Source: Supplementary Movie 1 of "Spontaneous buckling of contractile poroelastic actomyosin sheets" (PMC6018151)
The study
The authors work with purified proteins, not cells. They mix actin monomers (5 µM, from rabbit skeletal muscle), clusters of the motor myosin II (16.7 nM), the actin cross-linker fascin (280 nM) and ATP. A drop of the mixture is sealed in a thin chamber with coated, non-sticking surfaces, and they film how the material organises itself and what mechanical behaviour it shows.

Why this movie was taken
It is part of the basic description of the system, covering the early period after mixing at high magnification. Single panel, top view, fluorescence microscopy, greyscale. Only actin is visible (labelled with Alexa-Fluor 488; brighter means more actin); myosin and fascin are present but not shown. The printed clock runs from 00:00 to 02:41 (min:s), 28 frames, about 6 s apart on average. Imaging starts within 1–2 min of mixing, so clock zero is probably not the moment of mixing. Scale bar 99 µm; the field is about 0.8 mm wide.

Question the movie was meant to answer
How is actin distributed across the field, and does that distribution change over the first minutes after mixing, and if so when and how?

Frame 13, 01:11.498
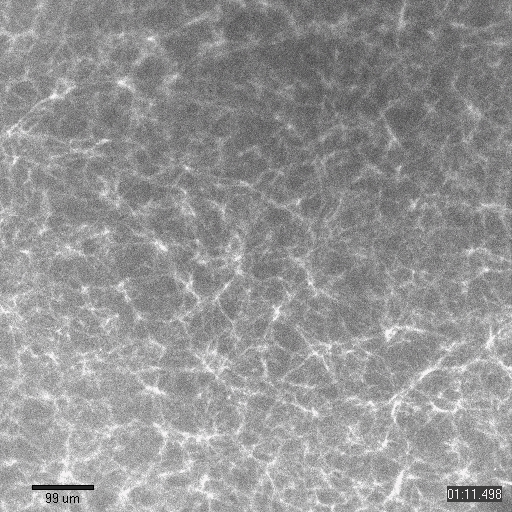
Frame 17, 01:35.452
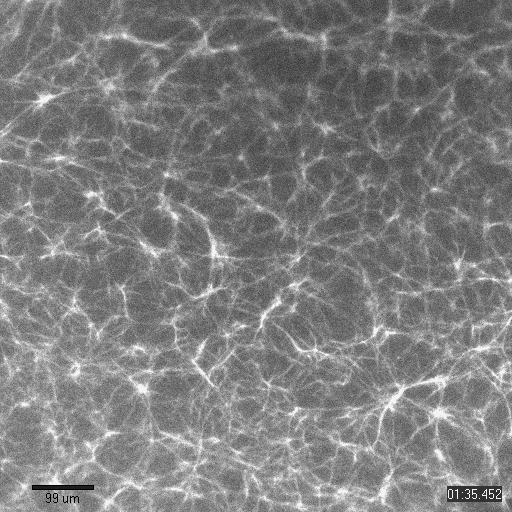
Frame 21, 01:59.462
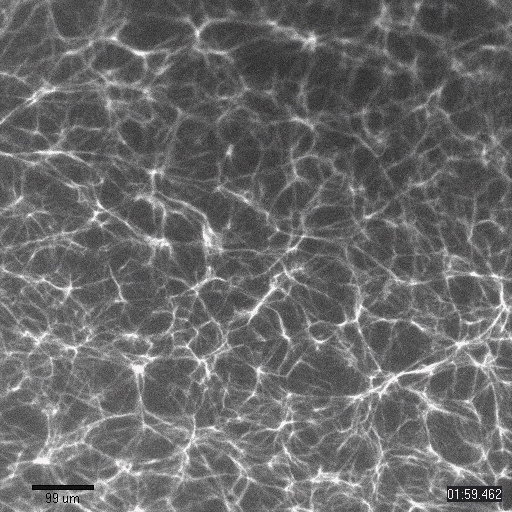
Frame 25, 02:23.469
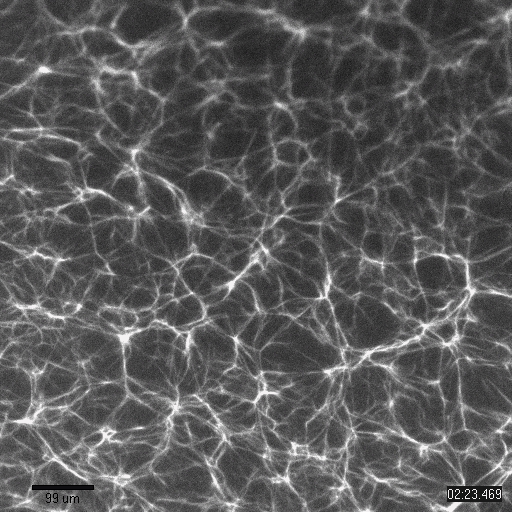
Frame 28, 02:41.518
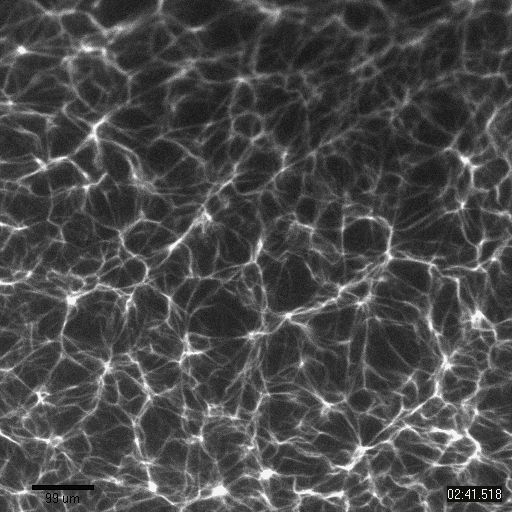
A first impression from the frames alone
A dense band of thick cables and bright nodes moves in behind the contracting mesh. Seen: from about 02:29 a second thick, node-rich chain enters the lower-right region. It runs roughly parallel to the first cable and across the direction of travel, and it looks more compact than the mesh ahead of it. Inference: a gel that loses solvent fastest at its margin could densify from the edge inward, so this may be a compacted rim or density front. It may instead be ordinary patchiness from an unseen region.

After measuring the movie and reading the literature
Denser gel slides in from one side
In the last 20 seconds, one crowded zone of thick actin cables slides into view from the lower right of a shrinking gel; it is probably part of the denser outer gel that the authors already describe in other drops, although the gel's edge is never seen here.

What cannot be shown comes first. The gel's edge is never in view, and the incoming material was outside the field at earlier times, so neither its distance from the rim nor its earlier density can be measured. There is one band, in one gel.

The observation itself is sound. A thick chain shows its tip by 02:11-02:17 and crosses the lower-right corner by 02:29-02:41, with crowded mesh behind. Each frame is rescaled to a maximum of 244, so I compared regions within frames. The corner rises from 1.09 of the frame median in frame 24 to 1.34 in frame 28, while the left, top and centre barely change. Of 117 same-size windows elsewhere, none matches it in frames 27 or 28; in frame 25, 37% did. The excess survives four illumination corrections in frame 28, but only marginally in one, which also removes it in frame 26. A finer mesh is my visual impression; the pore measure was too noisy.

The motion agrees with gel being drawn in from its outer side: speed in the last interval increases from 4.8 µm/s at upper left to 10.7 at lower right. The local strain test is weak. Lower-right compaction was slower than upper-left in the first of three intervals and faster in the next two, with no step at the chain. The material therefore probably arrived dense.

Other movies give qualified support. A dense outer zone is clear in 2 of 4: Movie 2, where the gel edge follows, and Movie 9. Movie 3 is mixed, with a weak excess in mid-contraction that reverses. Movie 8, late in contraction, is opposite: brightness increases away from its edge.

The paper reports that contraction starts at the boundary and that density rises first at the periphery and then inward. It plots this for other gels in Supplementary Figs 4 and 5, Fig. 5 and Fig. 4g. For this gel, Supplementary Figs 1 and 2 show homogeneity at 200 and 308 s, and Fig. 1b stops at 324 s, before the band enters by my time matching. Edge densification is also known in contracting microtubule networks.

I judge compacted outer gel about 65% likely and ordinary patchiness about 28%. The mechanism, unbalanced boundary stress with poroelastic relaxation, is the authors' and is untested here. What remains new is only that Movie 1 probably contains one more example.

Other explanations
1. Ordinary patchiness or a chance thick bundle advected into view, about 28%. For: a similar cable formed inside the field from about 00:41; n is one band; strain is nearly uniform; the band occupies only a corner. Against: no same-size window elsewhere in frames 27-28 matches it, and none in frames 12-24 exceeds 1.17. Those windows overlap and come from one gel, so rare patches outside the field are not excluded.

2. Strain localisation, a compaction band forming in place, about 4%. For: lower-right strain rate somewhat higher in 2 of 3 intervals. Against: no resolved step, and the chain is bright on entry. PIV windows of 64 px (about 100 µm) could blur a narrow step.

3. Display, lighting or focus artefact, about 3%. Rescaling is real but cannot favour one corner within a frame; lighting corrections change the size of the excess but not its sign in frames 27-28. Focus was not measured separately.

4. Stage drift showing another region: cannot be separated from mean velocity, but a rigid shift cannot produce the convergence measured in a check.

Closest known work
PMC6018151 (source, opened): same system; peripheral densification and inward propagation reported, plotted and modelled. Left as new: only that one such dense zone probably also enters Movie 1.

PMC4764591, Foster et al. 2015 (opened at passages): contracting microtubule networks in extract become denser at their edges, with speed increasing superlinearly from the centre; different filaments and motors, and an active-fluid account.

PMC5067607 (not opened, abstract opening only): boundary force balance in light-activated actomyosin gels.

PMC3388086 (not opened, abstract opening only): contraction mechanisms in actin/fascin active networks.

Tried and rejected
Raw brightness over time: rejected, frames rescaled. Mesh size by distance transform: too noisy to support finer mesh. First PIV pass: search range too small for the fast corner, repeated with a motion prior. Movie 2 PIV: stage apparently moves and the bottom zone is poorly tracked; strain rates not used. Movie 2 rows: the bottom row rises from 60 to 84-87 as the bundles enter, but the top row is brighter throughout (80 to 94-98), so brightness there is not a clean edge-to-centre profile. Movie 8 brightness profile includes beads, reduced by a median filter. Density at 00:50: not testable.

